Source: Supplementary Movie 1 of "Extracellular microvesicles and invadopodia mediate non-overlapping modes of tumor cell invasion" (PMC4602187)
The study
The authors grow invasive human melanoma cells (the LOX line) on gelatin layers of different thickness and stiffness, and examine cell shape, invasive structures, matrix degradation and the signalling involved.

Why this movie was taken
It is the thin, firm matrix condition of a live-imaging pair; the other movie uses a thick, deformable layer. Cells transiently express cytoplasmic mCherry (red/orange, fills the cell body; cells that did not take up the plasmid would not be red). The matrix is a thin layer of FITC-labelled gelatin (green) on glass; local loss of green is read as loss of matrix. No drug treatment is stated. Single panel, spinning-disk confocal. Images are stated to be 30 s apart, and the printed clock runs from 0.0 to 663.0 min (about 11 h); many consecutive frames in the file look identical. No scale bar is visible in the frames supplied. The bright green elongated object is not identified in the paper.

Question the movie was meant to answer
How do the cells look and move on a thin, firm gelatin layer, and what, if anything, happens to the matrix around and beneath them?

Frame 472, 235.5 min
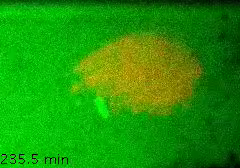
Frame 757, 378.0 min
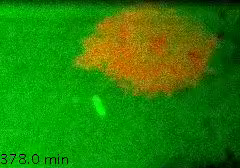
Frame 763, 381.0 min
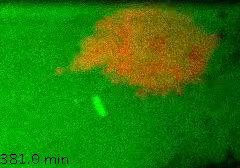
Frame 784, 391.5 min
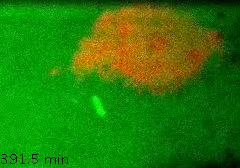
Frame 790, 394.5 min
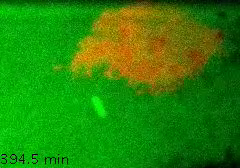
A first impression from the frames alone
Matrix loss becomes measurable as forward migration ends. Shown: the cell crosses fresh gelatin until about 210 min without leaving a cleared trail. It then makes little headway while FITC falls broadly and focally beneath it; the kymograph shows the covered line turning steadily poorer in FITC relative to mCherry. The notes measured almost no loss during migration and a higher loss rate afterwards, even in areas already covered for two hours. Inference: the cell may switch between a moving, non-digesting state and a stationary, digesting state. Contact time also rises over the same period, so the switch is not proven.

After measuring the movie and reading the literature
Late matrix loss: stopping or contact time?
In this one cell the gelatin does fade and pit mainly after the cell stops advancing, but fading also grows with how long each patch has been covered, and the tests for an extra effect of stopping disagree with one another, so a switch from moving to digesting is not shown.

First, what could not be settled. The claim needs many cells, an invadopodia marker and a protease inhibitor; this is one cell with none of them. The one test possible here, comparing loss at equal contact time before and after the stop, came out mixed.

A melanoma cell crawls onto thin green gelatin, advances for about 200 minutes, then gains little ground, drifts and leaves through the top. The late fading is real: green under the cell is down 4% at 184 min and about 17% at 454 min. Sixteen of 17 pits start after 210 min and one before; pits remain after the cell leaves. Green does not jump when the cell arrives or leaves and uncovered texture is stable.

'Almost no loss during migration' is not confirmed. By 148-166 min covered gelatin is down about 3%, and focal structure under long-covered gelatin is above background by 175 min. However, untouched gelatin can drift by as much as the early broad signal, so the early broad rate is uncertain.

Contact time explains much of the delay. Patches first touched at different times follow nearly the same curve once aligned to first contact; total loss follows dwell; and before the stop almost no gelatin had been covered for three hours, so pits had little chance to form. In a slow spell at 126-160 min the rate does not rise, and in the following fast phase older patches may already be losing green at the later rate (few samples).

Other measurements go the other way. With the global baseline, patches 45-200 min old lose green 1.5-1.8 times faster once the advance stops; with the column baseline the 45-90 min patches rise 2-3-fold while older ones do not rise. Structure at matched age is about twice as high late. Pit onsets are slightly tighter in clock time than in contact age. A modest rise with clock time is therefore possible, and a switch at the stop is neither shown nor excluded.

I favour ordinary digestion accumulating with contact (60%), with a clock-time ramp (20%) and a true switch (12%) behind it. That it is proteolysis by invadopodia is inferred from fixed cells.

The paper prints the late pits in Figure 2a and says crawling cells leave puncta in their wake, without rates or speeds. Slower movement during active invadopodia is published for 45 melanoma cells, so the idea is known and this movie adds no test of it.

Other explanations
1. Move/digest switch at the stop (about 210 min). FOR: 16 of 17 pits start after it; matched-age rates rise in some comparisons. AGAINST: signal before the stop; no rise in the 126-160 min slow spell; no further rise in old patches with column baseline; pit onsets average 160 min after the stop. About 12%.
2. Cell-wide ramp with clock time, unrelated to speed. FOR: clock term, 2x structure at matched age, clock-tight pit onsets. AGAINST: rates at 0-45 min contact do not rise (global -20/-17/-18/-21; column -24/-13/-8/-6). About 20%.
3. Baseline artefact (bleaching, illumination field over drifting gelatin). Cannot make local, persistent pits, but can equal the early broad loss and can produce the disagreement between baselines. About 8% as the main cause of the apparent timing.
4. Red-green overlap or shading: excluded by no step at arrival or departure.
5. Mechanical displacement as in Movie 2: no bright rims at the pits; unlikely.

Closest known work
PMC10006204 (passages opened), the nearest: A375 melanoma on FITC-gelatin migrate at 0.232 um/min before and 0.180 um/min during active invadopodia (45 cells), then return near the starting speed; GM6001 abolishes degradation. Same: melanoma, live FITC-gelatin, digestion linked with slower movement. Differs: invadopodia marker, many cells, modest slowing. Left as new here: nothing established; only an unproven late clustering of pit onsets in one cell.
PMC4103095 (passages opened): automated live measurement of matrix loss under WM2664 melanoma puncta, with bleaching correction outside cells and flat-field correction. Same type of measurement; has LifeAct.
PMC8070677 (not opened; abstract opening): FAK kinase inhibitors decrease melanoma migration and increase invadopodia activity.

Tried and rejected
My first conclusion, that matched-age rates are flat, did not survive fully: a second baseline and finer windows gave 1.5-3-fold rises in several age bins, so the verdict was changed from 'not supported' to 'cannot tell'. The first structure table was contaminated by the dark top rim drifting into the measured rows; redone without it. Red-green overlap rejected. Defocus as the source of pits rejected, although the bright object does gain contrast (1.19 to 1.76). Baseline placebos failed: held-out lower right and untouched-versus-untouched, +20 at 60-126 min, +7 at 126-160, -1 at 160-205. Column references run out on the right after about 292 min. Movie 2 passage measure is dominated by displaced bright gel. Cannot be run here: many cells, cortactin imaging, protease inhibitor.

